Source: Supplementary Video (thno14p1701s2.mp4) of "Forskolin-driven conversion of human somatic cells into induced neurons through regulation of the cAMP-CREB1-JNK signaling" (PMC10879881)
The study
The authors treat cultured human somatic cells, mainly BJ skin fibroblasts, with the small molecule forskolin, ask whether this changes the cells' identity, and test the role of cAMP, CREB1 and JNK signalling.

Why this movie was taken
It follows the same cells live through the treatment. The cells are most likely BJ fibroblasts; the caption does not name them. By the standard protocol, they are switched at about 80% density from serum medium to an induction medium (10 µM forskolin, 100 µM cAMP, bFGF, N2, B27, serum replacement), then on day 2 to a maturation medium that still contains forskolin, plus BDNF, GDNF and NT3. Single-panel, label-free greyscale transmitted-light (brightfield) view; no fluorescent marker. The methods give one image every 2 h for 132 h in a 96-well plate on a Cytation5 imager; the printed clock (yellow) reads 0 h in the first frame and 118 h in the last usable one. Red ellipses are added annotations, presumably marking tracked cells. Scale bar 200 µm.

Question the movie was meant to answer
Do the shape, number and arrangement of the cells change during forskolin treatment, and if so, how and when?

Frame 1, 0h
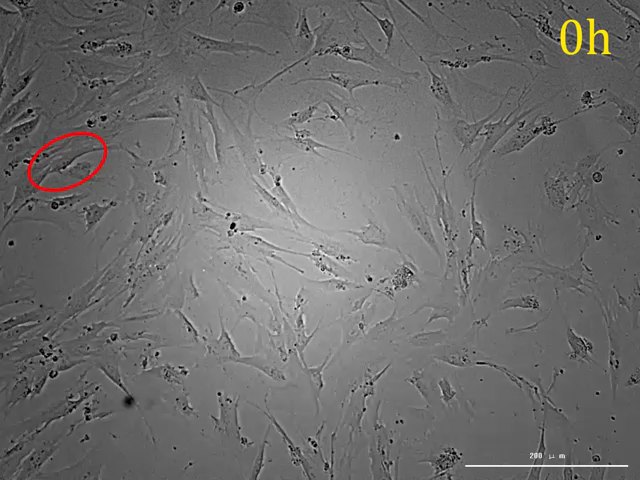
These cells, most likely BJ skin fibroblasts, hold their shape by balancing two forces: actomyosin stress fibres pull on integrin adhesions, while microtubules and protruding edges spread the cell over the plastic. Forskolin directly activates adenylyl cyclase. The added cAMP may contribute less if it is the unmodified molecule, because most cells are impermeable to it and can break it down outside to adenosine (PMC4373373). In many cell types, raised intracellular cAMP acts through PKA to lower RhoA activity and loosen stress fibres within minutes to hours (in LNCaP cells the shape change peaks within 1h and needs no new protein, PMC3510439), and through CREB1 to change transcription over hours to days. The experiment asks whether the cells only relax and retract, or pass into a lasting new state; shape alone cannot establish a new identity.

At the start the population is adherent and mixed. Some fibroblasts are broad and thin, with barely visible edges; others are spindle-shaped or triangular, and several already extend long, tapering processes, so slenderness by itself will not be evidence of conversion. Cells align in loose parallel streams on one side, as crowded fibroblasts do, but leave wide bare areas elsewhere. Many carry dark granules around the cell centre, probably vesicles, lysosomes or lipid, and scattered small round bodies are probably debris or dead cells. The ringed cell is a thin spindle lying along a flatter neighbour. The frame alone cannot show whether cAMP has already begun to act.

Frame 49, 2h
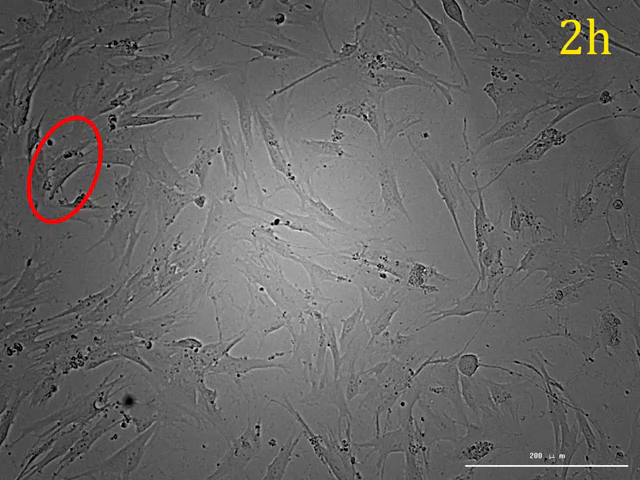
Two hours in, the population stays spread and attached, with no general retraction into small bodies bearing thin arms, the shape that strong RhoA loss produces in some cell types. If treatment began at 0 h, PKA has had time to act, so any loosening of stress fibres is partial or uneven here. The cells are remodelling, however. A spindle cell in the open area right of centre now appears longer, with a fine trailing tail, and the parallel streams have rearranged. The ringed cell, if correctly tracked, remains a thin, curved spindle but lies more steeply. Ordinary fibroblast crawling could explain these changes. Debris and cells share a sideways shift, so the view itself probably moved and migration distances cannot be read directly.

One cell near the lower edge now has a compact, rounded body with thin processes still attached. It may be retracting, preparing to divide or dying; a single cell does not show a drug response. Two hours is also early for a transcription-driven change of identity.

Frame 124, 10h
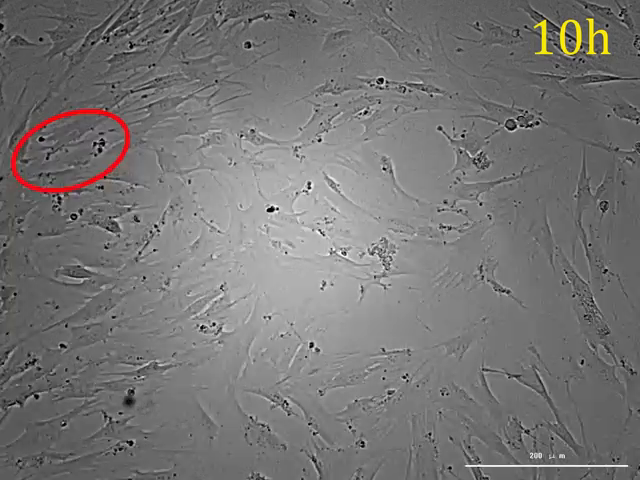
The fibroblasts crawl, re-spread and align rather than collapse. Near the upper left, cells that overlapped at several angles now lie in more parallel bands, with the clearest reorientation after 6h. Confluent fibroblasts commonly align this way through contact guidance, so this does not yet point to forskolin. Debris near the centre stays almost in place while the cells around it change, so much of this movement is genuine.

My single-cell reading of the ring was too narrow: it now encloses several elongated, overlapping cells, and the thin spindle cannot be followed with confidence.

Elsewhere, a granule-rich cell near the centre looks more compact, and another to its right is angular with short processes. Partial loss of RhoA tension could produce these shapes, but so could tail retraction or stress. The rounded cell near the lower edge is gone from view by 4h; its fate is unknown. CREB1-driven transcription could be under way, but most cells still look like fibroblasts.

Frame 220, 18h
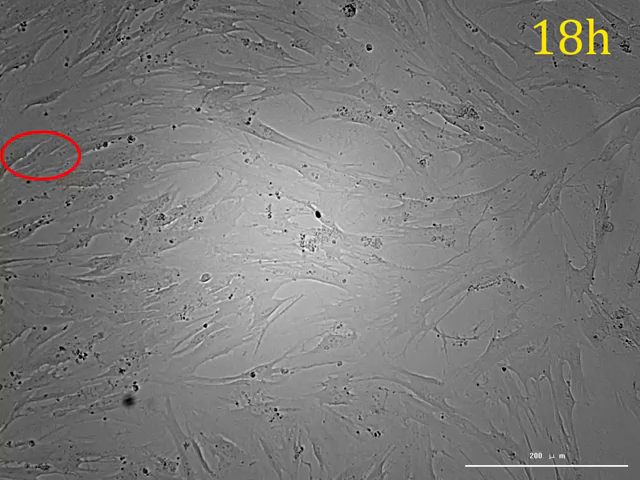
The fibroblasts are spreading into the open ground and joining a more continuous sheet, so cell-cell and cell-substrate tension now probably organises the population more than any collapse of the cytoskeleton. Long, flat cells extend into the gap below the centre, and the streams become more continuous across the left half, clearest by 16h. Contact guidance and ordinary crawling could explain this; bFGF may favour both motility and division.

Some cells also divide. At 12h two touching, rounded bodies near the top each hold a dark bar, as condensed chromatin would look in telophase, and a smaller pair of round bodies sits among the left-hand cells about where one compact spindle lay at 10h. Neither pair is still rounded at 14h, so the daughters have probably flattened into the sheet, though they cannot be picked out there. Raised cAMP has therefore not stopped the cell cycle in every cell by this time. A bright, rounded cell below the centre at 16h is absent at 18h; division, detachment or death would fit.

The angular, granule-rich cell right of centre no longer appears as a compact, spiky body by 18h, weakening lasting retraction as the explanation. Its identity, like that of the ringed cells, is uncertain. Most cells still look like fibroblasts, leaving any early CREB1 response invisible here.

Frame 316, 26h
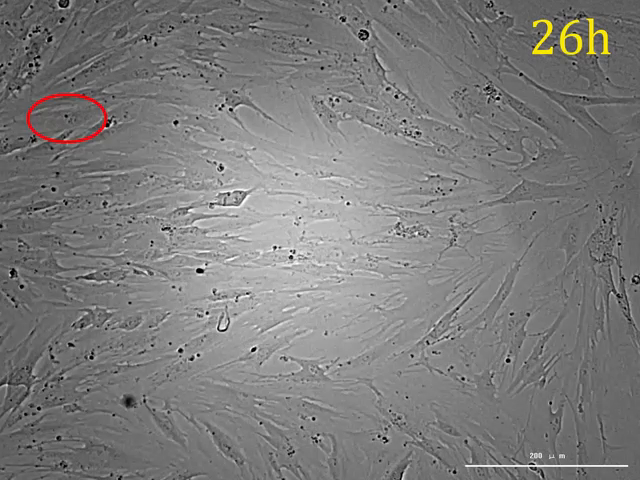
The fibroblasts now order themselves over longer distances: through the centre and left they form one stream of narrow, nearly parallel cells, which meets cells fanning out at other angles on the right. The central alignment is already clear at 22h and persists at 26h, while several rounded clearings seen at 18h are crossed or reshaped by elongated cells. Crowding and contact guidance would explain this, since spindle cells that collide tend to turn until they lie side by side. Lower RhoA tension from cAMP could help by narrowing cell bodies, but without an untreated culture that remains a guess. Edge sharpness varies with focus, so cell thinning cannot be judged from contrast alone.

One compact, angular cell with sharp edges stands out left of centre at 26h; it could be retracting or stressed, and its neighbours do not share its shape. The ring encloses pale, granule-bearing cytoplasm with no clear conversion. At about one day, the change is mainly in arrangement, so any CREB1-driven programme still lacks a distinctive shape here.

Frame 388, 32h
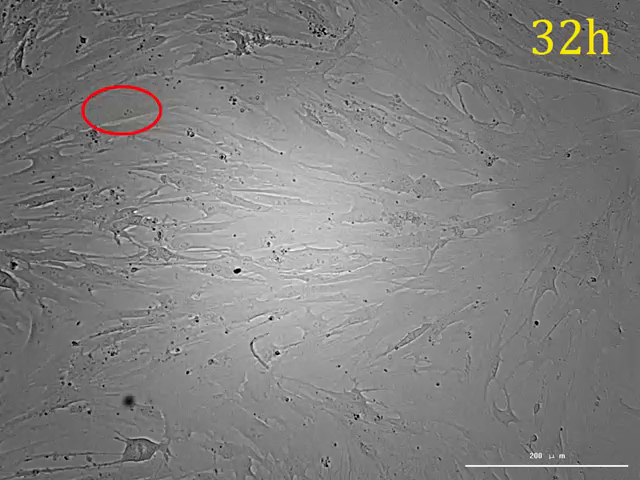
Individual fibroblasts now appear to pull in and spread out again at different times while the aligned sheet holds, so contraction looks local and mostly reversible rather than a population-wide collapse. The compact, angular cell of 26h has no clear counterpart at 28h, which weakens lasting retraction for that cell, though detachment is not excluded. The ringed cell, if correctly tracked, shows sharp edges and a granule-rich centre at 28h, softer edges at 30h and a pale, flat profile by 32h; it probably re-spread, although focus could contribute.

Meanwhile, several cells in the left-hand stream become angular and spiky, with gaps between them, at 30h, and some still are at 32h. Uneven RhoA activity under raised cAMP could leave such points, but tail retraction or stress could too. A compact cell near the lower edge carries long, thin processes at 32h, yet faint bands cross the middle of its body at right angles to its length, as a metaphase or early anaphase plate would. It is probably dividing with its processes still attached rather than taking a new form. Most neighbours remain flat or spindle-shaped, so a shared new cell shape, and with it any conversion, is not yet evident.

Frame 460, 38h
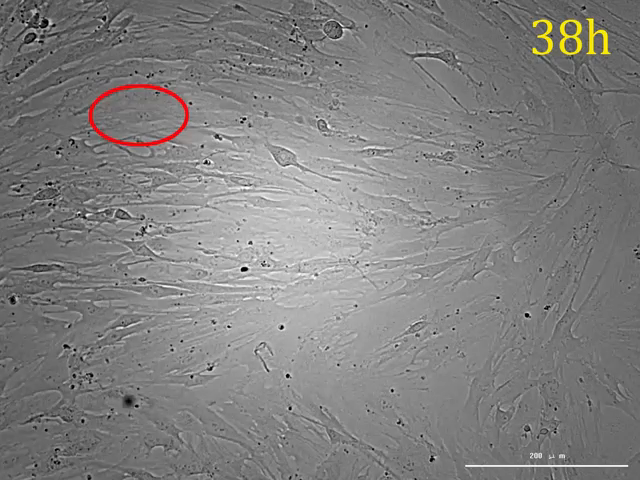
Some fibroblasts are still dividing while a minority of others pull their bodies in, and the sheet beneath them stays spread and aligned. The compact cell of 32h is gone by 34h, and two pale, granular patches straddle its old place, as re-spreading daughters would. At 36h a spindle-shaped cell at the lower edge holds a sharp, dark plate across its middle, the clearest metaphase here, and a two-lobed cell with a narrow waist in the upper centre is followed at 38h by two small, separate cells, which fits cytokinesis. The cell with the plate keeps its arms instead of rounding up. Mitotic rounding needs RhoA activity (PMC3763371), so lowered RhoA tension could explain this, but one cell cannot show it.

Other compact cells show no plate. By 38h one in the upper centre has a swollen body around a round nucleus, with a tapering process at each end, while another toward the upper right trails a long, thin arm. Retraction around microtubule-supported arms fits these, but crawling, stress or re-spreading after division could also produce the shape. A large, smooth, round cell below the centre at 36h is absent at 38h, fitting mitosis or detachment. The ringed cell, if correctly tracked, stays flat around its granular centre, supporting re-spreading. Two-process cells are therefore candidates to follow, not evidence of conversion.

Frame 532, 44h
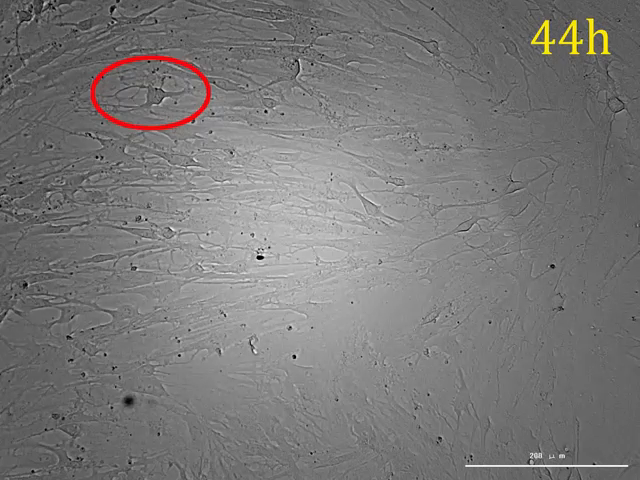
The ringed cell, if correctly tracked, now changes from a flat fibroblast into a compact, angular body with several branching arms. It stays flat through 40h, rounded clearings open beside its granular centre at 42h, and by 44h thin arms curve around larger openings. The order suggests that the flat lamella withdrew between anchored strands, leaving arms behind, rather than arms growing out of a finished cell body. In astrocytes and some fibroblasts, raised cAMP causes such stellation through PKA and lower RhoA activity; that probably applies here, though stress retraction could look alike. The delay of nearly two days argues against a simple immediate response and leaves room for slower transcriptional or medium effects.

Toward the upper right, the cell that trailed a long arm at 38h keeps its small body while its arms branch by 40h, and it is still there at 44h, so in this cell the shape has lasted about 6h and is not a brief contraction. A second small body with a long arm stands beside it from 40h. The two-process cell in the upper centre at 38h has no clear counterpart at 40h, however. The surrounding sheet stays aligned; neuronal identity remains unproven.

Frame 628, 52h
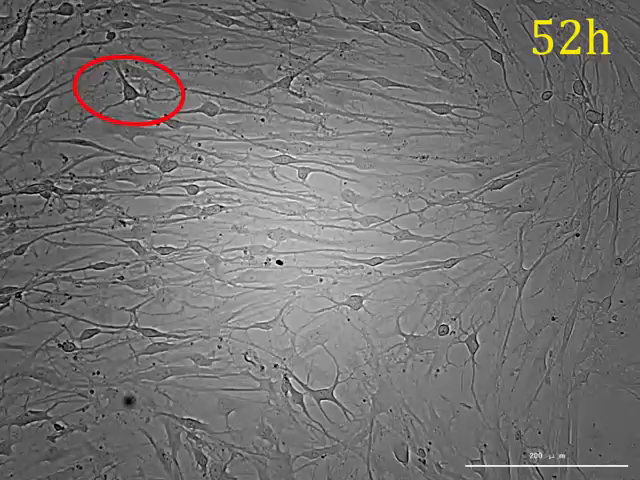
The response now spreads through the population: many fibroblasts withdraw their flat margins into small, thick bodies, each with a long, thin process at one or both ends. Compact bodies appear across the left and upper streams by 46h, become clearer by 48h and persist to 52h. Sharper focus after 44h exaggerates the onset, but not the later persistence. The arms still follow the old alignment, so cells probably retract sideways around microtubule-supported axes, as lower RhoA tension under PKA would allow.

The ringed cell keeps its compact body for 8h while its arms remodel, leaving a thick arm and finer ones by 52h; this weakens brief retraction as the explanation. Lower cells lag, some still flat, while one near the bottom centre shows curved, branching arms by 52h.

The timing brackets the scheduled day 2 medium switch, although the change is already visible at 46h. Medium exchange, slower transcription and accumulated cAMP effects cannot be separated here. The shape is neuron-like, but identity remains untested.

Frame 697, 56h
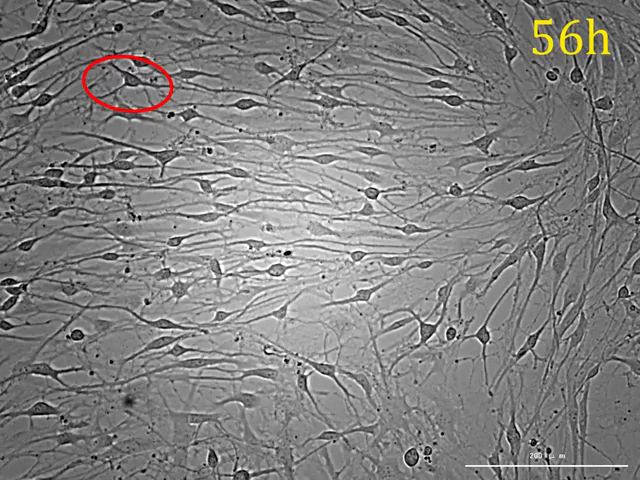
The retraction now reaches the cells that lagged. Fibroblasts in the right-hand fan and along the lower edge have gathered into small, thick bodies on long processes, several already narrowed by 54h, so most of the population now shares this shape. Stronger contrast at 56h exaggerates the bodies, but the arms and clear gaps between cells are visible at 54h too. Some pale, flat cytoplasm remains near the bottom centre.

The ringed cell, if correctly tracked, has held a compact body for 12h while its arms keep changing: the thick arm thins, and by 56h the body lies along the stream with fine branches below. A neighbour below it broadens by 54h, then is three-cornered at 56h with one long and one short arm. Lowered RhoA tension with microtubule-supported arms still fits, the arms probably being remodelled as well as left behind.

Several round bodies persist over the 4h, longer than typical mitotic rounding, so some cells are probably detaching or dying. Neuronal identity remains untested.

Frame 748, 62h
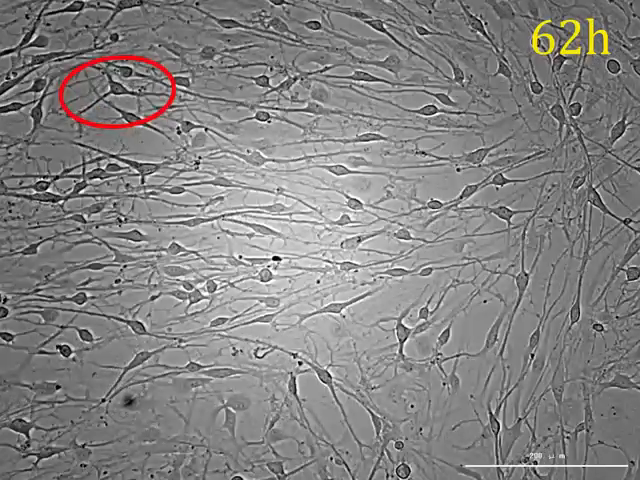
The population now holds its retracted form and keeps remodelling its processes, so this looks like a maintained state rather than a passing contraction. The ringed cell, if correctly tracked, has stayed compact for 18h. Its body becomes three-cornered by 58h, and its arm toward the lower left, already present at 56h, is thicker and straighter by 60h without clearly lengthening. Tension along an old strand, probably stiffened by microtubules, fits this better than new outgrowth. A spindle cell lies just below it throughout, but overlapping processes do not show a connection.

The three-cornered neighbour below keeps its long arm along the stream, but its short arm reaches about 40 µm across the stream at 58h and is a stub of about 15 µm by 60h, although a crossing strand may add to the longer length. Arms of one cell thus differ in stability: the long one is probably microtubule-supported, the short one a more labile extension. Toward the upper right, several small bodies gather where processes converge; lower adhesion to the plastic or tension along shared arms could draw them together. Near the bottom centre, remaining flat cytoplasm thins into a web of fine strands.

A large round body there persists through all 6h, making mitosis unlikely and detachment or death more so. Shape persistence still does not establish neuronal identity.

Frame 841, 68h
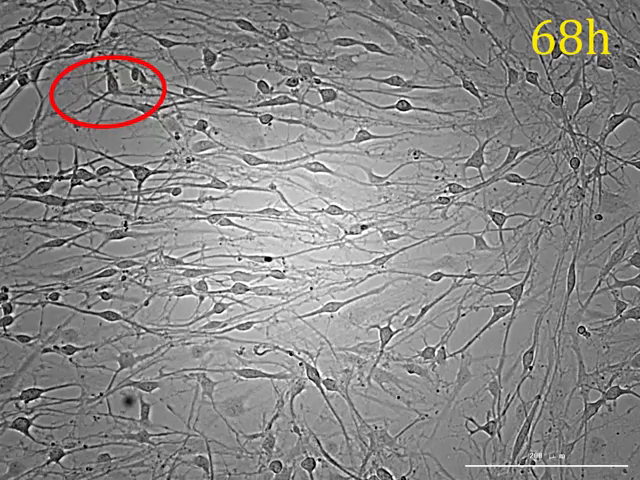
The retracted cells keep reshaping, and the cell body now moves independently of some of its arms. The ringed cell, if correctly tracked, stays compact and three-cornered through 66h; by 68h its body has lengthened and moved up along one arm, leaving the Y-shaped junction of the others behind. Uneven tension or adhesion among the arms could pull it, with myosin or microtubule motors probably carrying the nucleus. Migrating neurons move their bodies this way, but so do spindly fibroblasts.

The three-cornered neighbour below extends its stub across the stream again, into a clear third arm by 64h that is about 45 µm long at 68h. Growing back after it had shortened by 60h, this arm supports active outgrowth better than retraction along old axes, although a strand exposed by retraction is not excluded.

Across the field, small bodies and long processes persist, and processes still converge at the upper right. The large round body near the bottom is gone by 68h, which fits detachment. Neuronal identity remains untested.

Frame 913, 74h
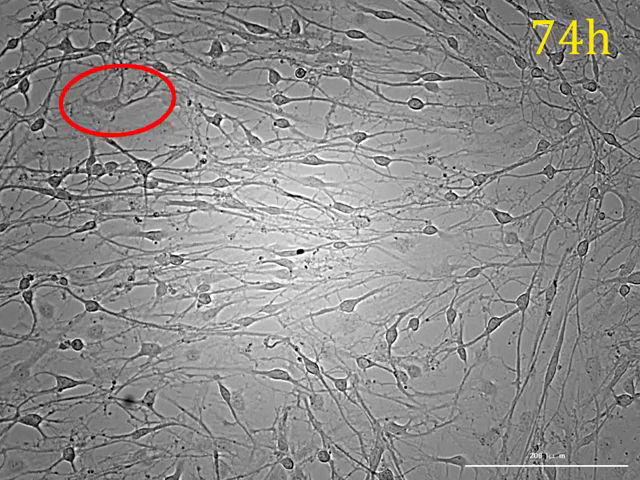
The retracted form now proves reversible in at least one cell, while most of the population keeps it. The ringed cell, if correctly tracked, has a dark, narrow body at 68h that turns paler and broader by 70h and three-cornered by 72h. By 74h it is a wide, thin sheet of cytoplasm with arms still running upward and to the right. Neighbours stay sharply outlined, so focus alone is unlikely to explain the thinning. Probably the lamella has re-spread between the arms through renewed Rac-driven protrusion and adhesion, although a flat patch beside it at 72h means a second cell could be contributing. This qualifies my 62h reading: maintained retraction describes the population, not every cell.

The three-cornered neighbour below keeps its body and all three arms, including the one crossing the stream, for the full 6h, so that arm has now far outlasted its brief extension at 58h. Uneven cAMP response or local adhesion could separate the two cells. A cell able to flatten again has not clearly committed to a neuronal identity.

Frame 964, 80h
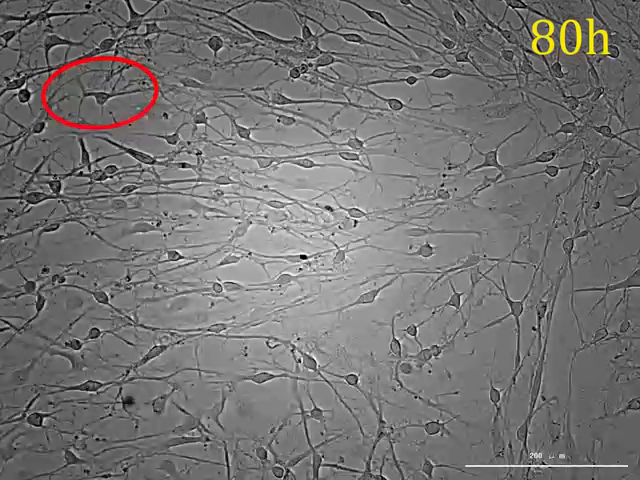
The ringed cell, if correctly tracked, retracts again within 2h, so its flattening at 74h was a brief excursion rather than a return to the fibroblast form. By 76h its wide sheet has become a thick body with several arms, by 78h a narrow spindle, and by 80h a small three-cornered body with fine arms. Retracting this fast needs no new gene programme: the cell probably lets go of weak adhesions and pulls its lamella in with residual myosin, while low RhoA tension and microtubules preserve the arms. A second cell contributing to the flat patch remains possible.

The three-cornered neighbour below changes the opposite way in polarity: its body stretches along the upper-left arm, the cross-stream arm thins by 78h and cannot be made out at 80h, though contrast is weaker then. Most cells keep small bodies and long processes, so the population maintains the shape while individual arms turn over. Neuronal identity remains untested.

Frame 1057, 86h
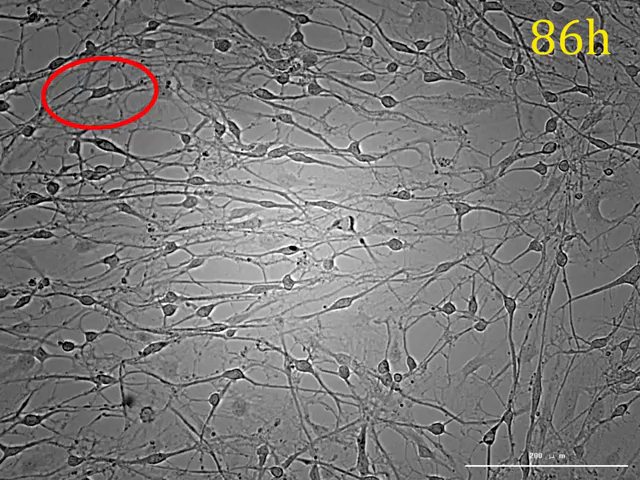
The ringed cell, if correctly tracked, goes through a second cycle of flattening and gathering, so its shape seems to fluctuate around the compact form rather than being fixed. By 82h its dark, three-cornered body has become a pale, granular patch; a body is visible again at 84h, and by 86h it is a sharp spindle with several arms. The arm toward the right stays throughout, so the cell probably alternates between local spreading and myosin-driven gathering at its centre while microtubules keep that arm. The second cycle makes my 80h phrase "a brief excursion" too narrow.

The neighbour below holds its stretched shape until 84h, then by 86h its body is shorter, plumper and farther up the upper-left arm. The body has probably been pulled along this arm, as in migrating neurons and some spindly fibroblasts.

Elsewhere small bodies and long processes persist, with a few pale, flat areas between them. The finer meshwork at 86h partly reflects better contrast. Neuronal identity remains untested.

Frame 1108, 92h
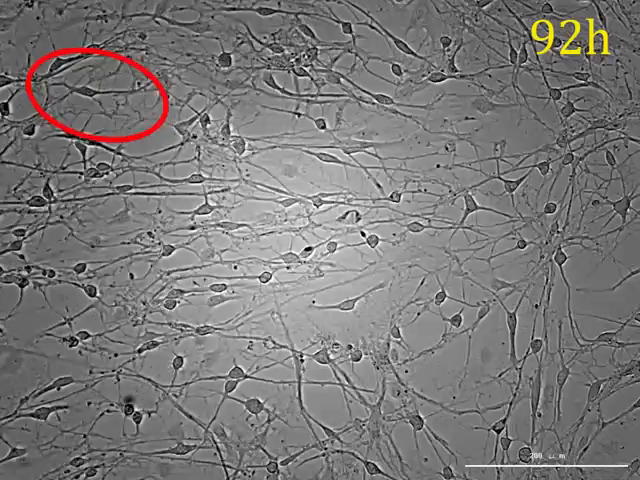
The ringed cell, if correctly tracked, now stays gathered instead of flattening a third time, so its fluctuation is not a regular cycle. Its body is a thick spindle at 88h, three-cornered at 90h and a slender spindle by 92h, with long arms to either side. The leftward arm becomes straighter and more distinct by 90h, while finer branches spread below the body into ground that was clearer at 88h. A stable pair of main arms, probably microtubule-supported, with more labile, actin-rich side branches would fit; some branches may belong to neighbours.

Below the ringed area, a cell that is a compact spindle at 88h broadens into a pale, flat triangle by 90h and is harder to make out at 92h. Its position outside the ring and the sharp edges of its neighbours make this a second, independent case of spreading. Right of centre, another cell keeps a compact body with several arms throughout. At nearly four days, the population maintains its form while individual cells keep remodelling; neuronal identity remains untested.

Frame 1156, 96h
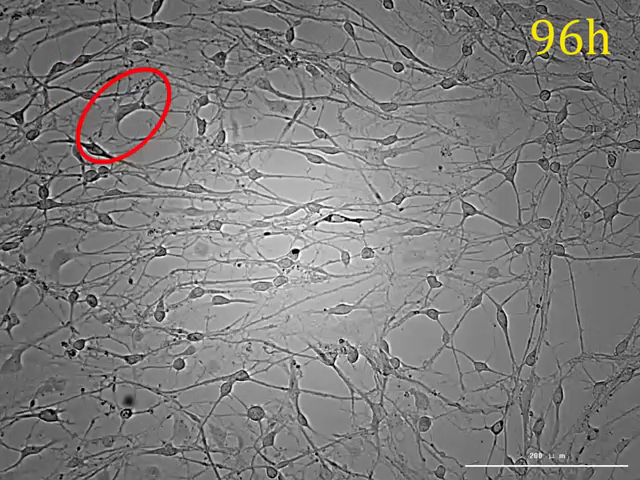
The population keeps its retracted form, while a few cells still move between flat and gathered states. Below the ringed area, the cell that flattened at 90h is a pale, three-cornered patch at 94h and a small, sharp body by 96h, so a cell outside the ring has spread and gathered again within about 8h. Farther down, another cell stays broad and pale beside a rounded clearing, which suggests an uneven response to cAMP.

The ringed cell keeps its spindle and two main arms through 94h. At 96h the ring moves to a different cell: the spindle is still close to its old place, just outside the ring. The newly ringed body is broad and curved and lies where only fine branches were visible at 94h, so this cell was probably flat there before. Its concave edge around a rounded clearing fits contraction between anchored arms.

The neighbour followed since 54h, now at the lower edge of the ring, turns dark and sharply refractile by 96h, suggesting stress. Near the centre, a cell already dark-rimmed at 92h draws out into a refractile spindle by 96h, suggesting thickening or stress. Neuronal identity remains untested.

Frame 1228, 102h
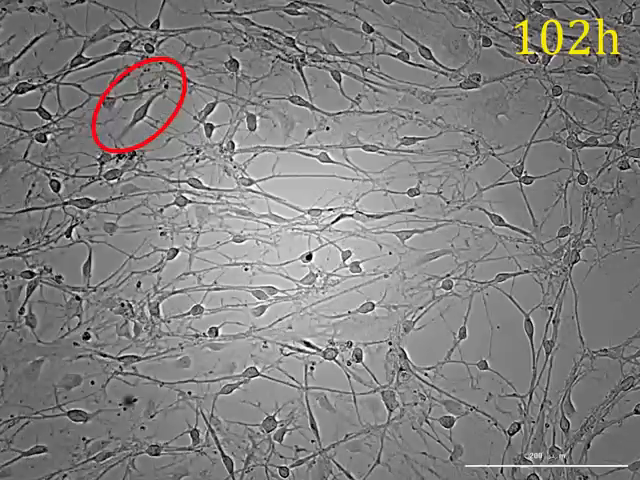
The ringed cell moves from several arms to a two-armed form, while a neighbour beside it dies. Its curved body pulls away from the rounded clearing and is star-shaped by 98h. By 100h it is a narrow spindle with straight main arms at opposite ends and fine side branches, and by 102h the lower arm is broader and paler. Side arms probably lost adhesion while tension along the stronger, microtubule-supported pair drew the body into line; the later broadening suggests local re-spreading.

The dark cell at the lower edge of the ring, the neighbour followed since 54h, breaks into a granular cluster by 98h, leaving debris at 102h. This fits apoptosis, possibly from stress or lost adhesion, and shows that more than 40h in the compact form does not guarantee survival. The refractile central spindle, by contrast, stretches into a longer, thinner strand by 102h without breaking up, so its darkness alone does not show death. Beside the ring, the spindle ringed until 94h keeps its two arms to 100h and is a pale, broader patch by 102h.

Most cells keep small bodies and long processes, so loss is selective and survivors maintain the shape. Neuronal identity remains untested.

